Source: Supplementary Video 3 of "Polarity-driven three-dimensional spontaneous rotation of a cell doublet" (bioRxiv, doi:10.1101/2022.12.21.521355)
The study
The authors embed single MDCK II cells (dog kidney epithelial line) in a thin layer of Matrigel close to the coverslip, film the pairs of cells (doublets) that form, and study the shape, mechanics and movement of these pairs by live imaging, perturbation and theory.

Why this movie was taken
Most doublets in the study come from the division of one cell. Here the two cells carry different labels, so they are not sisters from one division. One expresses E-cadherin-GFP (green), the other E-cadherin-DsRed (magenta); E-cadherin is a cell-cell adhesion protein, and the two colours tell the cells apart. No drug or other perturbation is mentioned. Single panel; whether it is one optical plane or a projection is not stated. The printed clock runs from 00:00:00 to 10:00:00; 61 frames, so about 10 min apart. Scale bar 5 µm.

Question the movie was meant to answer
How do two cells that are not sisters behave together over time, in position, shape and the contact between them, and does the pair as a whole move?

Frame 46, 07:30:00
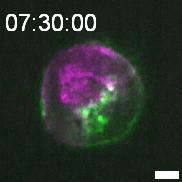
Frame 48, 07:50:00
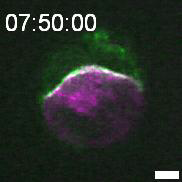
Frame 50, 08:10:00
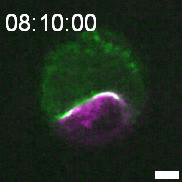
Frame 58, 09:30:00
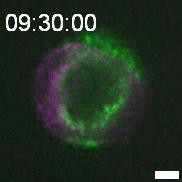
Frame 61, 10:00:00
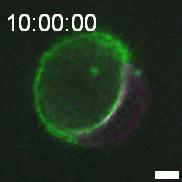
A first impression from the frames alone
A granular E-cadherin-GFP patch stays at the same matrix-facing site for longer than one rotation period. Seen: bright GFP granules, reaching slightly beyond the main outline in some frames, sit at the top to upper right at 07:50, 08:10, 08:30, 08:50, 09:00, 09:20, 09:30, 09:40 and 10:00. That is about 130 min, against a cycle of about 110 min, while the contact and the DsRed cell change position. Weaker GFP granules appear near the same site at 03:00, 04:30, 05:00 and 06:10. Inference: a structure carried by a turning cell should move away. A stationary one could mark a pole of the rotation axis, a matrix-anchored protrusion or adhesion acting as a pivot, or cadherin-bearing membrane left on the Matrigel. A pivot might contribute to the late change in axis.

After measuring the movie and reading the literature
Cadherin grains persist; anchoring is not shown
In one rotating pair of cells, grains of a cell-adhesion protein are seen at the top border in all 14 frames of the last 130 minutes, but that spot may simply lie near a rotation pole for part of the time, and whether anything is anchored to the surrounding gel was not tested.

What could not be tested comes first. Single grains cannot be followed at 10 min spacing, there is no z-stack for a true axis, and no adhesion, actin or matrix marker. Everything here is one pair in one movie.

In that pair a GFP-labelled and a DsRed-labelled kidney cell rotate in Matrigel. Granular E-cadherin-GFP is seen at the top or upper right in 14 of 14 frames from 07:50 to 10:00, not explained by the clock overlay. It is a changing band rather than one patch. With a fair radial window it is brighter than the mean of other GFP border in 8 of 11 testable frames, dimmer in 3, and clearly brighter than the brightest other border in 2. DsRed is centred on the top in none of the 14, though its edge reaches that sector in 3, so a full turn past the site is not shown.

The argument that a carried structure must move away does not hold generally. The projected axis in frames 53-61 is about 72/252 degrees, 18 degrees from the top, and near a pole surface hardly moves. If the movie is a section, an in-plane axis also lets new membrane of the same cell appear at one rim angle. I put this at about 55%, as inference.

Several measurements go against it. In frames 48-52 the site is about 72 degrees from the estimated axis; the site is within 25 degrees in only 5 of 10 windows, with weak coherence in 47-57. Green outside the DsRed edge is higher at the top and upper right than elsewhere in frames 17-36, though not in 42-47. In frames 42-45 faint green lies outside DsRed. Rim patterns at 120 min correlate more in the late block than before, from three pairs. An anchored protrusion (about 25%) or left-behind membrane (about 12%) therefore stays open, but neither is shown, since out-of-focus GFP cell would look alike. Conversely, by a brightness-run test the site lasts only 7 frames. The pivot idea is untested and not favoured.

One of 12 SV2 doublets keeps a bright region about 190 min while its contact turns, but it touches a neighbour and both cells are labelled.

The paper shows this movie only from 03:30 to 04:30 (Fig. 1c) and reports axis drift and protrusions, but no such patch in the parts read. Six searches found none. A z-stack with a matrix marker would decide.

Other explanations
(1) Matrix-anchored protrusion or adhesion persisting while the cell turns, about 25%. For: 14 of 14 frames; persistence through 48-52 far from the estimated axis; green outside DsRed in 42-45 and the site-specific excess in 17-36. Against: grain identity not kept, no marker, GFP cell itself mostly at the site after frame 47.
(2) E-cadherin-bearing membrane left on the Matrigel, about 12%. For: same specks. Against: faint, main speck moves from x 89 to 100 px between frames 43 and 44; out-of-focus GFP cell gives the same picture.
(3) Overlay, compression or bleed-through, under 5% as the whole cause: clock halo excluded. In frames 1-16 magenta exceeds green at the site (19.2 v 10.9), so bleed-through cannot be excluded for those.
(4) Pivot causing the late axis change: untested and not favoured. The site was occupied in earlier turns and the axis moved away in 42-52 before returning; timing in 1 pair cannot show cause.

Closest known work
Nearest, opened in part: the source preprint 10.1101/2022.12.21.521355. Same movie; reports axis drift and protrusions/adhesions near the contact edge. Left as new: only the description of GFP grains at one image site for 14 frames in 1 pair.
PMC12714399 (opened, passages): MDCK cysts with rotational or invasive phenotypes, protrusions, focal adhesions, matrix deformation; no fixed site or pole in the passages read.
PMC11609601 (opened, passages): MDCK doublets in Matrigel, apical protein gp135 at the matrix-facing surface; not E-cadherin, no rotation in the passages returned.
PMC11473597 (not opened, abstract only): migrasomes, the known kind for the left-behind reading.
Six searches found no report of an E-cadherin patch at a fixed matrix site in a rotating pair; they also did not return the source paper's own title, so their reach is limited.

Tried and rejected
A check's strong vertical line at the top was partly a masking effect; a uniform window weakened it to 8 of 11 frames above the mean of other border. Whole-rim lab-frame correlation in 47-61 is -0.08 at 60 min but 0.33 at 90 and 0.49 at 120 min (only 3 pairs), v 0.20-0.33 at 120 min in earlier blocks; leaving out top and upper right lowers it to -0.35, 0.09 and 0.26. This mildly favours a fixed site, against my reading, but equally allows return after a turn. The above-1.8x-median run test gave only 7 frames late and 9 early (at 185 deg), against a fixed bright site. Green outside DsRed: site-specific in 17-36, not in 42-47, where 165-220 deg reaches 14.0 and 225-290 deg 14.7 v 10.4-10.8 at the site. Single-grain tracking abandoned. SV2 scan merged neighbouring doublets in one panel, which was re-measured. I withdraw three statements of my first version: that the top is 'clearly brighter only in frame 48', that the rim correlation 'gives no sign' of fixity, and 'seven searches'.

